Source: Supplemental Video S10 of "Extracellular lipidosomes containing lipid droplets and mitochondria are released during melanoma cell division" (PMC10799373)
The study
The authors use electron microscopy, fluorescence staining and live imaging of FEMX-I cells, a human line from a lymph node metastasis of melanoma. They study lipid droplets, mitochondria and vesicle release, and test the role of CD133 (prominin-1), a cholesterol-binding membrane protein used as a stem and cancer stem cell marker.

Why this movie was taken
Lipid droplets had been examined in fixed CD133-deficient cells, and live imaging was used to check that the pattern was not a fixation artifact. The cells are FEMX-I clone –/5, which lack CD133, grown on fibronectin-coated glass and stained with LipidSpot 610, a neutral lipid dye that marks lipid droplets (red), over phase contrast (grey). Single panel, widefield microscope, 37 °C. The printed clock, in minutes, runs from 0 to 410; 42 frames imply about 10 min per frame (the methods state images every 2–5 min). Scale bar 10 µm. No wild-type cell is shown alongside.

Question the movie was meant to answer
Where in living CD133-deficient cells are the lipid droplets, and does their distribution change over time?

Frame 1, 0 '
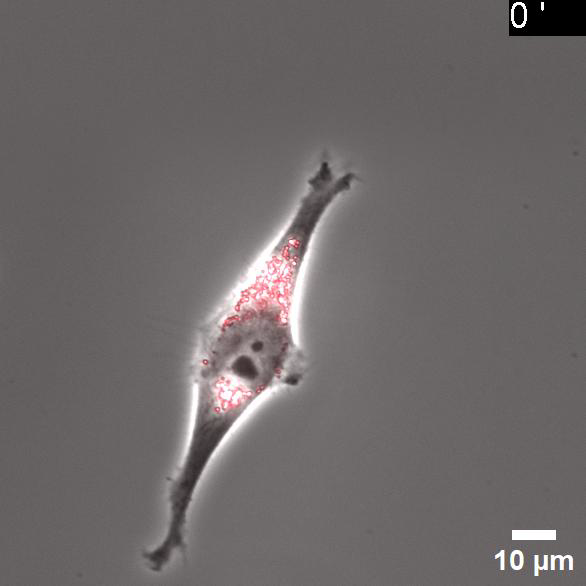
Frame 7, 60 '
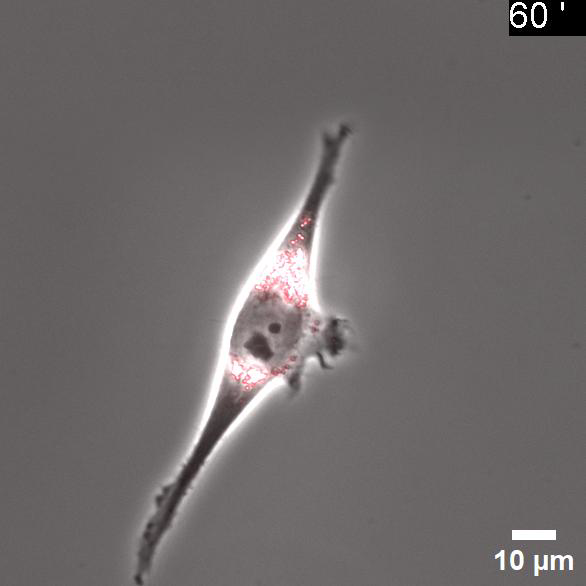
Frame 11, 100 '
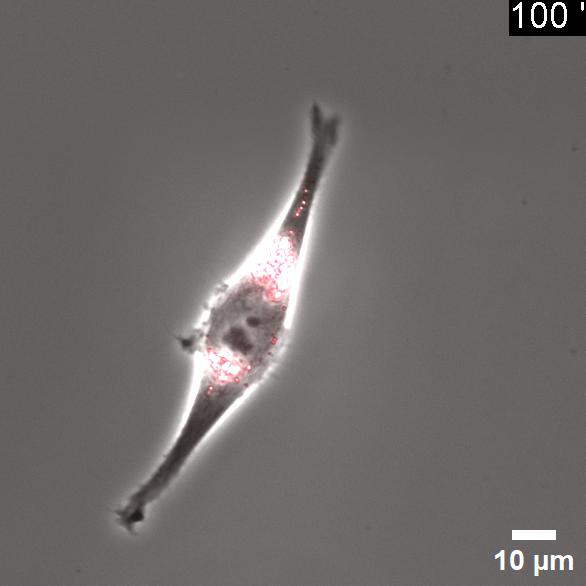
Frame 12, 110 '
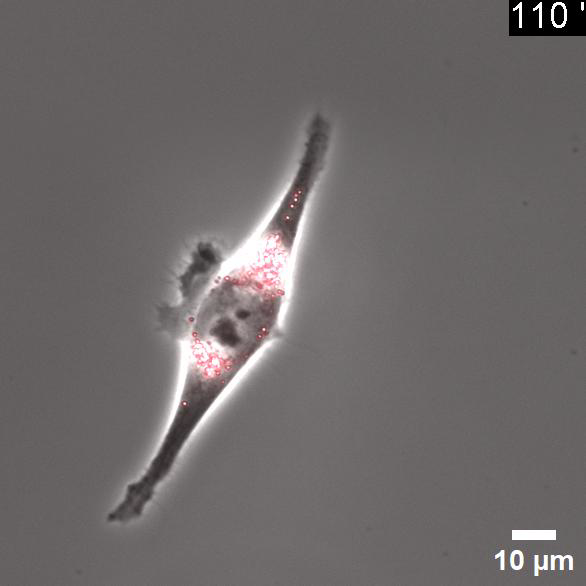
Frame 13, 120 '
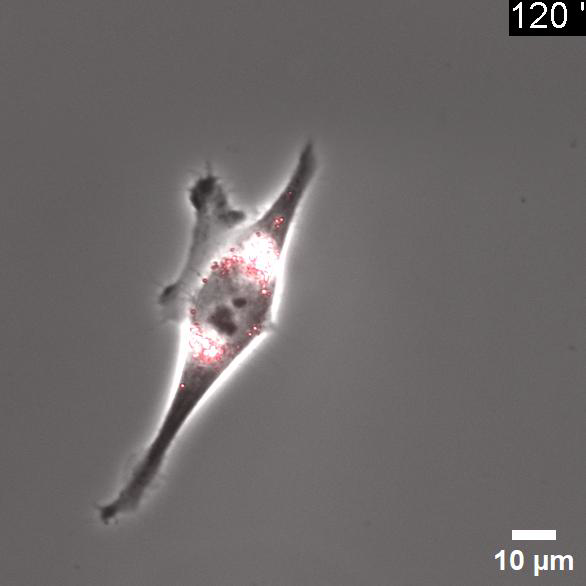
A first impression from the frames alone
New protrusions repeatedly start beside the nucleus, changing sides between episodes. Seen: most new lateral protrusions arise at the level of the nucleus rather than along the process shafts: short ones on both flanks at 0-20 min, one flank at 50-80 min, the opposite flank at 90-130 min, the first flank at 170-190 min (this becomes the third arm), then the opposite flank at 280-290 and 350 min, and at 400 min according to the notes. Inference: the cortex beside the nucleus may be a favoured protrusion site because the body bulges there, tension is lower than on the concave edges, few droplets lie there, or the nucleus presses on the cortex. The change of side suggests inhibition or traction feedback between flanks. The notes describe each event but not the shared site.

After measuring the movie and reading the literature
New cell arms start beside the nucleus
In one crawling melanoma cell without CD133, 40 of 41 marked side-protrusion positions lay on cell edge nearer the nucleus than usual and both new arms came from there, but both sides were often active together and the cause was not tested.

Untested first: no curvature-controlled null, no second scorer, no wild-type comparison and no nuclear displacement could be done, so cause remains open. All counts are from one cell.

A spindle-shaped melanoma cell has two anchored tips and a swollen middle that holds the nucleus. The first reader saw side protrusions start beside that nucleus and swap sides. The site holds for this cell; the swapping is not established.

Ruffling sheets and spikes repeatedly leave the flank near the nucleus. Forty of 41 marked root-frames were nearer the nucleus than the median non-tip edge, at a median of 11 µm. They are repeated views of far fewer protrusions, marked mainly in nucleus-centred crops. Measured along the whole bipolar cell, 32 of 37 spike-bins lay between 20 µm above and 10 µm below the nuclear centre, and none on the lower shaft; only 20 of 37 were strictly at nuclear level, and some upper hits are segmentation error. One shaft spike was real. Over hours the roots shifted with the nucleus, but not step by step, and not in the tripolar phase. Both new arms trace to flank protrusions: the upper left one from about 110 min and the right one from about 170 min.

Both flanks were active at 0-20, 40 and 90 min and unequally at 110-150 min. The bipolar order of dominance is only both, right, left, right; the last three episodes are all left. The left-right correlation is -0.51 with p=0.078.

The likeliest account is ordinary shape: protrusion from the wide middle between concave, taut-looking sides. In the tripolar cell the left edge was straight and silent from 200 to 270 min and bulged later, when it protruded. Yet the 280 min episode began from a straight edge, and equally bulged frames were silent. The nucleus as cause fares no better: it was farthest from that edge just before 280 min. Adhesion-held corners remain possible; in wild-type S7 a spike seems to stay while the nucleus slides past, and shaft spikes persist. Of five other movies opened, S11 shows similar flank starts and S7 is mixed, both by eye.

The paper reports bipolar-to-tripolar change through cleavage of an existing extremity and prints stills of this cell in Fig. 10C without comment on protrusions. I did not see the images of Fig. S3. The nearest opened paper, PMC7374753, maps lateral protrusions of elongated cells on fibres along the entire body. What is left as new is a local preference in one cell, so I score it low.

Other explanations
1. The nucleus itself favours the site, by pressing the cortex or through linked actin (about 20%). For: in the bipolar phase the nucleus touches both flanks, and roots and nucleus shift together over hours. Against: steps do not correlate; just before the 280 min episode the nucleolar centre was at its farthest from the left edge in that quiet period (13.8 µm, frame 28), while an edge at 9-10 µm was often silent.
2. Adhesion-held corners re-used on the substrate (about 20%). For: early left roots stay nearly put (frames 1-3); in wild-type S7 a spike seems to stay while the nucleus slides past (by eye); tripolar sites are no tighter in the nuclear frame. Against: over 160 min roots shift with the cell.
3. Scoring bias or chance (about 10%). For: crops centred on the nucleus, one scorer, top-hat sensitive to the body bulge. Against: no hits on the lower shaft in a check, and clear large flank lamellae in frames 7, 12-14, 18, 30.
Low droplet density: not separable from nuclear position. Flank-to-flank inhibition: not supported.

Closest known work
PMC7374753 (nearest opened, in passages): elongated fibroblasts on fibres form lateral protrusions along the entire body, plotted along normalised cell length; it adds that lateral filopodia-to-lamellipodia transitions in 2D usually go with turning. Same: lateral protrusions mapped on elongated cells. Differs: fibres, other cells, no nuclear preference. Left as new: only the clustering near the nucleus in this one cell on flat fibronectin.
PMC4894969 (opened in passages): Pk1-Arhgap signalling at the lateral cortex confines protrusions and gives cyclic shape change in random-moving cancer cells. Differs: no nuclear siting.
PMC12527913 (abstract opening only): lamellipodial crawling at convex, purse-string at concave edges of epithelial gaps. Differs: tissue gaps.
PMC12757058 (abstract opening only): seesaw competition between protrusions of branched cells at junctions.
PMC9982589, PMC4377574 (abstract openings only): links between protrusive tips or invadopodia and the nucleus; not lateral start sites.
PMC10799373 (source, passages): bipolar-to-tripolar change.

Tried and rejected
Two automatic outlines failed (droplet zones lost; halo and background included); the third misses thin lamellae, so frame-difference maps were abandoned for hand-marked roots and a width top-hat. A binomial test is not used: its episodes were chosen by eye and are not independent. Left-right anticorrelation: not significant, from post-hoc maxima. Step-by-step tracking of the nucleus: not significant. Tripolar nuclear-frame test: no advantage. Bulge and nuclear gap: neither predicts onset. Searches gave no direct match in open titles and abstracts.

